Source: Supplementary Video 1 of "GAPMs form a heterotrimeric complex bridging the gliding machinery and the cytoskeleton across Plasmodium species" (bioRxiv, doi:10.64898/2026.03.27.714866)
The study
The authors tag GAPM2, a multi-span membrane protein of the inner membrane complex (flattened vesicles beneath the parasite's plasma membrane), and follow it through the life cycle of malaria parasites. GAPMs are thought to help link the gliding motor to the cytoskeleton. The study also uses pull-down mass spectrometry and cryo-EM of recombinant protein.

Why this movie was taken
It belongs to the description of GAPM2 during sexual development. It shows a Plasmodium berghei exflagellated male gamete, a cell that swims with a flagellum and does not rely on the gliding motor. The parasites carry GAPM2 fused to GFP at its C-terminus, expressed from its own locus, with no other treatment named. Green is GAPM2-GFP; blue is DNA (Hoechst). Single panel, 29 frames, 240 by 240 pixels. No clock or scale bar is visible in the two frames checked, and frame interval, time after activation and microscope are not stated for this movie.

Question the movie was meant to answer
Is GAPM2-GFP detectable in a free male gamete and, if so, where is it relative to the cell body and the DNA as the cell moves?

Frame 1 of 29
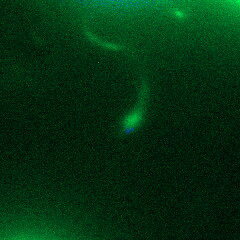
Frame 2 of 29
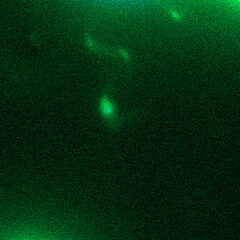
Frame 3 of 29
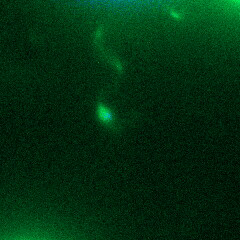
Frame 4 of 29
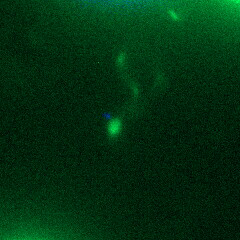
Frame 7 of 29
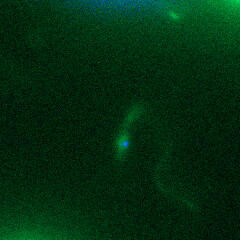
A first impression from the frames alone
GAPM2-GFP extends along a flagellated cell that does not use the gliding motor. Seen: GAPM2-GFP marks the swelling and most of the slender body, including long stretches with no detectable Hoechst-stained DNA (frames 10, 14, 16-17), so the signal is not confined to the nuclear region. Known from the background: GAPMs are membrane proteins thought to link the gliding motor to the cytoskeleton, and this cell swims with an axoneme. Inference: GAPM2 could sit in the gamete's limiting membrane or a membrane beside the axoneme, with a role separate from gliding, or be carried over from the gametocyte. The movie cannot separate these, and no untagged control is shown.

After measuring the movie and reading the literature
GAPM2-GFP signal along malaria male gamete, already reported
In the one swimming malaria male gamete filmed, green signal from tagged GAPM2 runs along the thin body and is brightest in a swelling at one end, as the paper already says; whether that glow is the intact protein in the gamete is untested, and the paper's own protein blot shows a strong fragment of about the size of GFP alone.

What the green signal is in this cell is untested. There is no untagged or free-GFP gamete and no blot of purified gametes, and all that follows rests on one gamete in one movie.

The malaria male gamete is little more than an axoneme, a nucleus and a tight membrane. It swims by beating. GAPM2 belongs to the inner membrane complex, which anchors the gliding motor, so its tag in this cell deserves a check.

The signal is real. Green away from the swelling and DNA dot is present in 24 of 29 frames, against no false pixels in an empty zone. The swelling is brighter and wider. Green also extends beyond the DNA. The displayed blue contains about a third of the green; once this is removed, 14 frames with both a visible DNA dot and measurable body give body DNA averaging 0.29 units against dots of 44-166. That residue is slightly above zero in 12 of 14 frames, so very faint DNA is not excluded, and frame 9 reaches 2.2% of its dot. Frames 10, 16 and 17, cited by the first reader, have no DNA dot in the gamete and cannot test the point. The dot shifts by up to 34 px from the swelling, most simply from sequential exposure (inference).

The paper already makes the observation. It says that each male gamete retained signal along its length with enrichment at its tip, citing this movie, and that GAPM2 persisted despite flagellar movement. Figure 1B shows a similar gamete.

The cause is open. The line's anti-GFP blot has a marked ~25 kDa band at least as strong as the ~67 kDa band in both GAPM2-GFP lanes, close to GFP alone and partly the first reader's refuting result. But lysates were schizonts and gametocytes, and clipping could arise in preparation. On the other side, activated gametocytes show surface plaques, and their pulldown enriches GAPM1, GAPM3, GAP50 and PhIL1 over GFP alone, with MyoA not significant. So intact, motor-poor complex exists shortly before gametes form. Carry-over from the gametocyte, as membrane protein, free GFP or both, is my best account; a gamete function is possible but unsupported.

In print, PhIL1 marks the activated male gametocyte periphery, whereas IMC1g was not prominent on flagella and stayed with the residual body. If GAPM2 is intact in gametes, that difference would matter. The deciding test is an anti-GFP blot of purified gametes, with untagged and free-GFP gametes imaged at the same settings, then immunoelectron microscopy.

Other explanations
Overlapping forms, not exclusive; none tested in a free gamete.
1. Mainly soluble cleaved GFP (about 0.35). For: ~25-30 kDa band; continuous fill, brighter where thick; diffuse green at 0 min, when the legend says the protein is absent. Against: intact complex in the gametocyte pulldown; bright tips in Figure 1B.
2. Intact GAPM2 in inherited membrane, idle (about 0.35). For: surface plaques, pulldown. Against: body is 5-9 px wide with no resolved edges; no gamete blot.
3. Intact GAPM2 with a function in the gamete (about 0.15). For: persistence, and a gametocyte pulldown without significant MyoA. Against: no perturbation in gametes.
4. Autofluorescence (about 0.1). For: no untagged gamete shown. Against: signal exceeds background in 24 of 29 frames and fades as a reference spot does. Bleed from Hoechst is unlikely: green is strong where DNA is about 1% of the dot or less.
5. A second or tangled gamete: possible for frames 18-29; frames 13, 14 and 16 show one filament leading from the swelling.

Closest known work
Nearest: source preprint 10.64898/2026.03.27.714866 (opened): same movie, same observation, same glideosome contrast. Nothing is left as new in the observation; what remains is a caution about the GFP-sized band and about which frames can show missing DNA.
- PMC5686188 PhIL1 (opened): PhIL1-GFP peripheral in activated male gametocytes, binds GAPM1-3 and GAP50 but not MyoA, MTIP or GAP45; authors argue IMC proteins act in gamete development. Differs: gametocyte, not free gamete, in the passages read.
- PMC11708024 IMC1g (opened): IMC1g-HA "not prominent on the flagella but associated with the residual body" in exflagellating males; knockdown modestly reduced exflagellation. Differs in sign.
- PMC10719364 (opened): microgamete nucleus coiled round the axoneme inside one membrane, so a dot-like Hoechst signal needs care.
- PMC4150949 male gamete proteome (opened): no GAPM or IMC passage in the text; protein tables not checked, so presence or absence of GAPM2 is unknown.
- PMC7820811 IMC review (opened): fate of IMC membrane after gamete activation described as unknown.
- PMC3828762, PMC10269477, PMC7327484, PMC8853644 (opened): no free-gamete IMC localisation in passages read.

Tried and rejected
- Blue along the body as strong DNA: rejected; it is 0.34-0.36 x green from the display. A residue of 0.29 +/- 0.07 units stays unexplained.
- Frames 10, 16 and 17 as DNA-free stretches: rejected; no DNA dot in the gamete.
- DNA outside the cell in frames 4 and 12 as biology: sequential exposure is simpler.
- Fading green as protein loss: reference spot fades too.
- Membrane versus lumen: not decidable at 5-9 px width.
- Cleaved GFP as the whole answer: not accepted, because the gametocyte pulldown shows intact complex.
- Length in micrometres: not given; no scale.

